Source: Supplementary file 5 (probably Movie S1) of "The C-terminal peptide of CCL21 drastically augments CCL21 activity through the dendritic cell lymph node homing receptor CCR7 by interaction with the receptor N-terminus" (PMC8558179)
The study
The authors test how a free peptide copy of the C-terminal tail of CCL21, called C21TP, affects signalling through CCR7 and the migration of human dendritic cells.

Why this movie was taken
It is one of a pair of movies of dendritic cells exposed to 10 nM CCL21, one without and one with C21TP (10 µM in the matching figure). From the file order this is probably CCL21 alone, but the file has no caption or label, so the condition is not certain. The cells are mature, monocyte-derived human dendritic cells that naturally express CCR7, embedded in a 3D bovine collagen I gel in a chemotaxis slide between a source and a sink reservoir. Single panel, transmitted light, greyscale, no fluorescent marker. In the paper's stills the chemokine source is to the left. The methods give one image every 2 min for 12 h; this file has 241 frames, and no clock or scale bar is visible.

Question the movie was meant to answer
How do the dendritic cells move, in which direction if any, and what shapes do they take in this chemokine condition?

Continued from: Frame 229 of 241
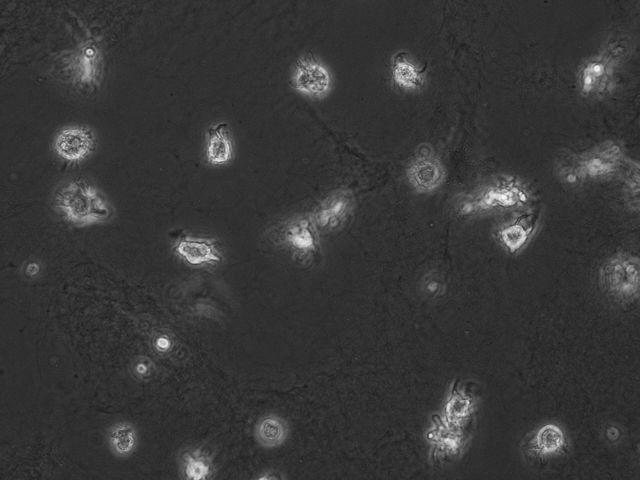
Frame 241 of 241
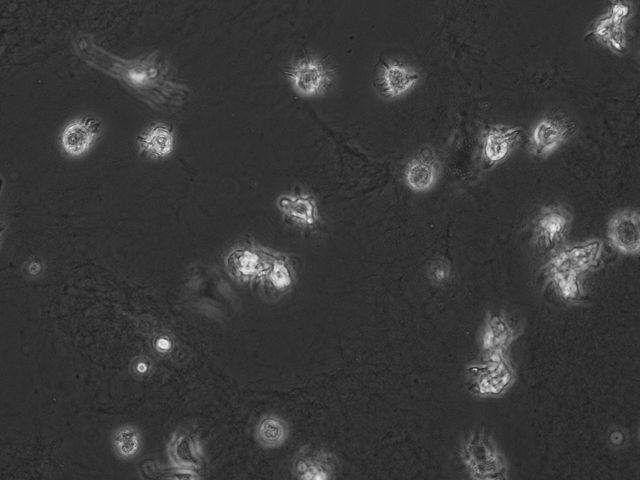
The dendritic cells end as they began: strongly motile, quick to change shape and partners, but without a shared course. The upper sourceward advance does not build: two cells there reshape their dendrites almost in place, and a deeper or shallower neighbour stretches away from the source with a long process behind it. Another cell gains over a body width sourceward, brushing that stretched cell on the way, and one exits at the source edge.

Partner exchange continues. A source-side cell moves inward and packs with one mid-gel cell while the other separates. In the lower group, a cell arriving from the far side slips between two partners as they part. Far-side cells clump, then split within about 4 minutes, fitting weak, mobile adhesion.

The immobile round cell stays fixed. Over the whole film, tracked cells gain no net ground along the presumed gradient, whereas in the paired film cells taking similar steps run steadily to the source side. Here the motor works and the steering is missing, which fits the CCL21-only arm: at 10 nM, full-length CCL21 is a weak guide for human dendritic cells (PMC8836243).

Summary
CCL21 engages CCR7 on mature dendritic cells, and Gi signalling can bias actin assembly toward the source while myosin II pulls the body and rear along. Here the motor ran vigorously, but no steering was detectable. Times assume 2 min per frame, giving 8 h; if the file spans the full 12 h, they lengthen by half.

At the start, cells were clustered, and many were round and bristly. Within 16 min many crawled in different directions. By about 84 min they cycled between spiky, veiled, elongated and compact forms, exchanging partners. Runs of two to four body widths followed (from about 2 h), toward and away from the source, with many crossing the gradient. The clearest stretched crawls came near 5.2 h. Several upper cells gained sourceward ground together at about 6.4–6.8 h, but the advance then fragmented. By 8 h cells had spread into the initially sparse mid-gel; exchange across the edges could contribute.

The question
The cells alternate between bristly rounded bodies, broad veils, elongated bodies with trailing processes, and compact ruffled forms (frames 43, 112, 133–158, 229). They move actively but repolarise often and share no direction: neighbours choose opposite ways (59, 102, 162), and the best sourceward phase (194–204) does not last. Automated tracking gives a net drift of zero within about a quarter body width per hour, with a chemotactic index near 0.01 (95% range −0.05 to 0.07). In the paired movie the same tracking finds 95% of displaced tracks going to the presumed source side, at about 2.6 body widths per hour (index about 0.6), with the same median step speed. The two conditions therefore differ in steering, not in the motor.

The absence of guidance fits the CCL21-only arm. In the same kind of slide, human dendritic cells respond weakly to 10 nM CCL21 and much better to 100 nM, and C21TP is reported to boost CCL21 by occupying the negatively charged CCR7 N-terminus (PMC8836243). Removing CCL21's tail also raises its potency in dendritic cell chemotaxis (PMC5145889). The files carry no condition labels and the gradient was not imaged; CCL21 can form short-range gradients in collagen (PMC9234131), so a cell far from the source may see little slope.

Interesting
1. Cells slide around partners, travel together, then part, and some reverse after touching (112–133, 162–181). Contact may reset polarity, or adhesion may simply be weak. Reversibility is fairly certain; redirection is not. Compare turning angles after contacts with matched contact-free intervals, then block candidate adhesion molecules.

2. Some cells run for many minutes in the wrong direction (the once-streaked cell, 92–102; the newcomer, 181–194), yet successive steps are almost uncorrelated on average (mean cosine about 0.1, against 0.3 in the paired movie). A gradient may turn brief, cell-made polarity into a lasting front; in mouse dendritic cells a stable CCL19 gradient is needed to stabilise leading-edge protrusions (PMC9395945). I am confident of the difference, less of the cause. Image labelled CCL21 with F-actin and myosin reporters, vary the dose, and compare with uniform CCL21 and CCR7 blockade.

3. Three small round bodies appear where trailing parts of cells had been: at a tail's knob (frame 74), at the tip of a withdrawn process (about 211) and where a ringed mass shrank (about 228). All stay put to the end. Anchored rears probably tear off during contraction, a cost of moving through a mesh, although debris or a cell at another depth could mimic this. Their persistence is clear, their identity uncertain. Test with membrane and DNA labels, annexin V and myosin inhibition.

